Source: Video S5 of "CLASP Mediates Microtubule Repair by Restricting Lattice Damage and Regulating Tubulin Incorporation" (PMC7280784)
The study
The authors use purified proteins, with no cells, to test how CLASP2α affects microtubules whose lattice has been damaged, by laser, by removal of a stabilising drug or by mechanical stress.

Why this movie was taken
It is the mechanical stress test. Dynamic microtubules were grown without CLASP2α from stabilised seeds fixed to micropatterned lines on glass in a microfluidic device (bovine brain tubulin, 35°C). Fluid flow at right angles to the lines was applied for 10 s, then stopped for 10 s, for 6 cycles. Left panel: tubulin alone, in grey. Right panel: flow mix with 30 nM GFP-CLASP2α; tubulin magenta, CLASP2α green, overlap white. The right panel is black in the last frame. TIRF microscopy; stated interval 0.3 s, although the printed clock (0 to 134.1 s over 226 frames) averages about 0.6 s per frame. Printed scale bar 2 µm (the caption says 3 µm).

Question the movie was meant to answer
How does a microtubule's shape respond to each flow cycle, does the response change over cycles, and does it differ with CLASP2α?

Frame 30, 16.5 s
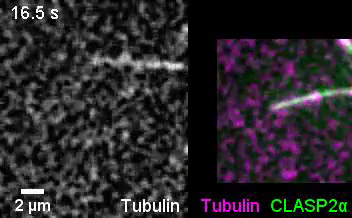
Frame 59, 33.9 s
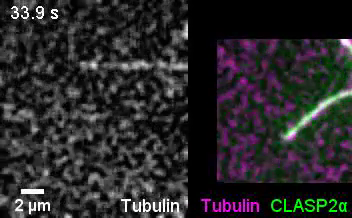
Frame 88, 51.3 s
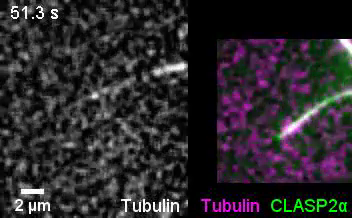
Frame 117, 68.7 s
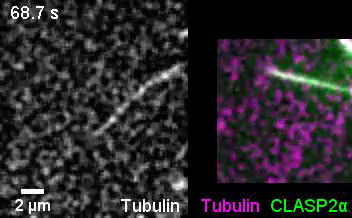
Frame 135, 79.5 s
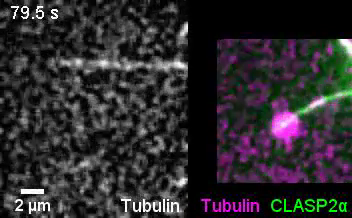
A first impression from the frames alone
The CLASP2α-bound microtubule becomes more compliant at almost constant length, mostly by the second load. The first bend is sustained from about 6 to 16.5 s at roughly 2 to 2.4 µm, so it is not just a missed brief peak. The second reaches about 4 µm and later ones about 4.4 to 5.6 µm, while visible length rises only about a tenth. Cantilever scaling makes growth too small a cause. In the tubulin-alone panel, by contrast, growth explains most of the rise. At face value this runs against simple protection by CLASP2α. Early lattice softening before CLASP2α acts, a loosened anchor or a weaker first flow pulse could each produce the step, and the flatter later series could be the protected phase.

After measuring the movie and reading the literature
Bigger later bends, but softening cannot be told
One microtubule with CLASP bends about twice as far from the second push onward, but more than half of the change is a tilt near its base, and without knowing the flow in each push nobody can tell from this movie whether the tube itself softened.

A microtubule fixed at one end and pushed by flow is a cantilever: its bend depends on push, length, stiffness and the angle of its base. The first reader saw one CLASP2a-coated filament bend about twice as far from the second push onward with little growth, and read this as higher compliance.

The deciding test cannot be made from this movie. Flow speed in pulse 1 rests on one clipped bead streak, so a weaker first pulse is neither shown nor excluded.

The bend itself is real. In 5 of 5 later loads the tip drops 4.1-5.5 um below base level, against 2.1 um in load 1, while visible length grows 3% by load 2 and about 12% by load 6. Load 1 is sustained, and frames repeat only after the panel goes blank.

Fitting the shape separates rotation at the crop edge from bending of the visible lattice. Rotation accounts for 55-70% of the extra drop in 5 of 5 later loads, whatever flow angle is assumed. Whether that is a swivelling seed or bending just outside the crop is untested.

The remainder is real bending, and it speaks for the first reader in part: visible turning is greater than in load 1 in 5 of 5 later loads, and load divided by stiffness is 1.37-1.65 times higher at load 2 for every flow angle. It then falls back towards load 1 in loads 3 and 6. With oblique flow, which bead streaks suggest, those two cannot be told from load 1; with vertical flow load 6 still can. Subtracting the rest shape makes the step larger. The quantity is load over stiffness, so either could vary. Pulse shapes do vary: the first rises slowly, later ones jump, and load 4 relaxes while flow is on. Forward drift of bead-like blobs in two rests, and a blob before load 1, suggest residual flow.

The paper already plots these bends. Fig. 4E shows cycle 1 as the least bent and cycle 4 as the most. Its stiffness values come from bead-calibrated fits: the CLASP2a mean is flat at cycle 2, and 3 of 20 filaments soften. One softening filament would therefore not contradict its population claim. The supplement has no flow data. In the control filament, load over stiffness changes within overlapping intervals while length grows about half.

I put unequal load plus base change at 60% and real softening at 30%. What remains is a caution for 1 filament: its base angle changes once, whereas the published fit assumes a clamp in the seed direction.

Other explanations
1. Real lattice softening, early and possibly before CLASP2a acts (about 30%). For: load/stiffness 1.37-1.65 times at load 2 with intervals above 1 for all three flow angles; more visible turning in 5 of 5 later loads; 3 of 20 CLASP2a filaments soften in the paper. Against: loads 3 and 6 fall back towards load 1; the paper's bead-calibrated CLASP2a mean is about 103% at cycle 2 and its lowest individual means there are about 75% by eye. The ratios here (1.37-1.65) correspond to 61-73% at constant flow, which overlaps or lies just below that lowest value. The movie filament is not identified among the 20.
2. Base change alone, with load and stiffness constant (about 5%). Against: visible turning also changes.
3. Growth alone (about 3%). Length rises only 3% by load 2.
4. Missed peak, noise or repeated frames (<2%). Sustained first bend; right panel repeats only from frame 220.
5. CLASP2a directly changing rigidity (<3%). Green is on the filament from frame 1; first-cycle persistence length does not differ with CLASP2a.

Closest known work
PMC7280784 (source; opened) is nearest: same filament and same per-cycle bends, calibrated softening, a minority softening under CLASP2a. Left as new: only the split of this filament's bend into edge rotation and visible bending.
PMC6053307 (opened, passages): summarises Schaedel et al. 2015, that repeated bending softens dynamic microtubules; reports no ageing of its own filaments over cycles. No CLASP; optical traps.
PMC13345139 (opened, passages): CLASP2 repair of kinesin-1 damage; no flow-bending stiffness in the passages.
PMC7611741 (opened, passages): self-repair under motors; no stiffness series in the passages.
PMC13159159 (abstract only): kinesin-driven buckling damage.
Schaedel et al. 2015 was not found in the search and was not read.

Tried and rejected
Polynomial slopes and a free column trace overran the tip or failed in the left panel. First left fit used a wrong edge height, redone. First bead detector found mostly the filament, replaced. Pulse-1 flow speed: not obtainable. My first draft said load/stiffness simply returns to the load-1 value; the flow-angle test shows that this depends on the model, so softening was raised from 15% to 30% and the verdict changed to cannot tell. Residual flow is not uniform: a bright blob in the left panel moves up and left during rest (frames 98-102), opposite to the right panel. Right frames 220-226 are blank. Scale is 2 um (print) or 3 um (caption); ratios do not depend on it.

